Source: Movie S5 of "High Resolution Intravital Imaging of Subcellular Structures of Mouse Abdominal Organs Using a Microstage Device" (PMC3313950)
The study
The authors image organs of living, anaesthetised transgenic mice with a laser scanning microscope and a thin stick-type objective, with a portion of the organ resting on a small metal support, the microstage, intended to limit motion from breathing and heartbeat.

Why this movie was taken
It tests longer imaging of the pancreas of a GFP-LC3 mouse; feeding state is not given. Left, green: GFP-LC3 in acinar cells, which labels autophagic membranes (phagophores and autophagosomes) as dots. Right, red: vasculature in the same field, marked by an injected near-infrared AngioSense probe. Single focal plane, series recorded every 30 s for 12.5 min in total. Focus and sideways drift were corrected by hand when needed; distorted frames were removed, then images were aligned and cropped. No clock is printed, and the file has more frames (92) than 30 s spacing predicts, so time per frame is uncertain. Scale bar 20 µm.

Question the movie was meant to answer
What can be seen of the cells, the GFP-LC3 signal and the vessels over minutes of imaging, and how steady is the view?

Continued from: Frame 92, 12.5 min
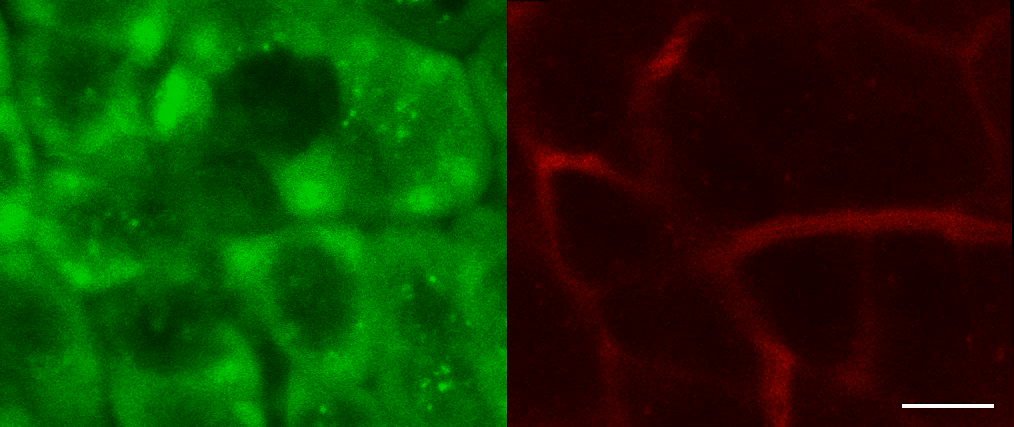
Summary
Acinar cells make and secrete digestive enzymes, capillaries supply them, and autophagy recycles their cytoplasm. Most GFP-LC3 stayed diffuse, while dots marked probable autophagosomes in some acini. From 0 to 12.5 min (approximate times), the central dots of the large acinus and the brightest basal dot of the lower-right cluster stayed in place; most dots followed throughout moved less than 2 µm. Other dots changed over minutes: new ones appeared at two sites at about 4.0 to 4.3 min and beside the large acinus's dark interior from about 10.3 min, while others faded. From about 7.9 to 9.0 min, one of two neighbouring dots nearly doubled in contrast as its partner dimmed. Cell outlines and vessels drifted slowly in one direction, so some of these changes are probably focal. No coordinated wave of autophagy or long-range transport appeared. The static dots are probably confined among granules and rough ER, or are partly GFP-LC3 aggregates.

AngioSense stripes in the upper capillary kept changing, and streaks in the horizontal vessel came and went, probably as blood cells displaced labelled plasma. The main vessels kept their courses and approximate widths. The horizontal and left-hand vessels kept their contrast, while the far-side capillary and the branch beside the lower-right acinus dimmed by roughly a fifth to a quarter.

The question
The movie answers the question partly. It clearly shows individual acini, diffuse GFP-LC3, roughly micrometre-sized dots and the surrounding capillaries. Sideways position is very steady after correction, alignment and removal of distorted frames, with overall shifts well below the width of a dot. The raw stability of the supported organ therefore cannot be judged.

Depth is less steady: outlines, dots and vessels become steadily less like the first view, without returning to it. Both labels also brighten and dim together in cycles of about four frames, and GFP-LC3 stepped up by about 12% at 3.2 min; neither should be read as biology. The cycles suggest that about four frames were kept for each 30 s time point, so neighbouring frames may be only seconds apart. The view is good enough to follow prominent structures for minutes, but one plane cannot establish formation or clearance of single autophagosomes. Changing stripes make perfusion probable without measuring flow.

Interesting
1. Two dots about 2 µm apart in the acinus below the upper-left one changed together from about 7.9 to 9.0 min: one brightened as the other faded, and the bright one lasted to 12.5 min. They could have coalesced, passed LC3 from one to the other, or turned in depth. Confidence is high for the brightness change and low for its cause. Fast Z-stacks with a lysosomal marker would test it.

2. Autophagic load differs between neighbouring acini. The lower-right cluster is rich in dots throughout, while the round acinus beside it shows few by 11.3 and 12.5 min. Some dots lie in or beside dim, presumably granule-rich cytoplasm, though across the field dots do not favour dim areas. In another mouse study, autophagic vacuoles enclosing zymogen granules were readily found after alcohol but not in control acini (PMC7210479). Confidence is moderate for the difference in this plane and low for its cause. Z-stacks, a granule marker and a lysosomal inhibitor would help.

3. Small spots in the AngioSense channel appear outside the obvious vessels, and several, including one near the lower edge, persist at fixed places. Random noise is therefore unlikely. They could be probe taken up by macrophages or acinar cells, or autofluorescent lysosomes. Confidence is low. Uninjected controls, macrophage labelling and a lysosomal marker would separate these.

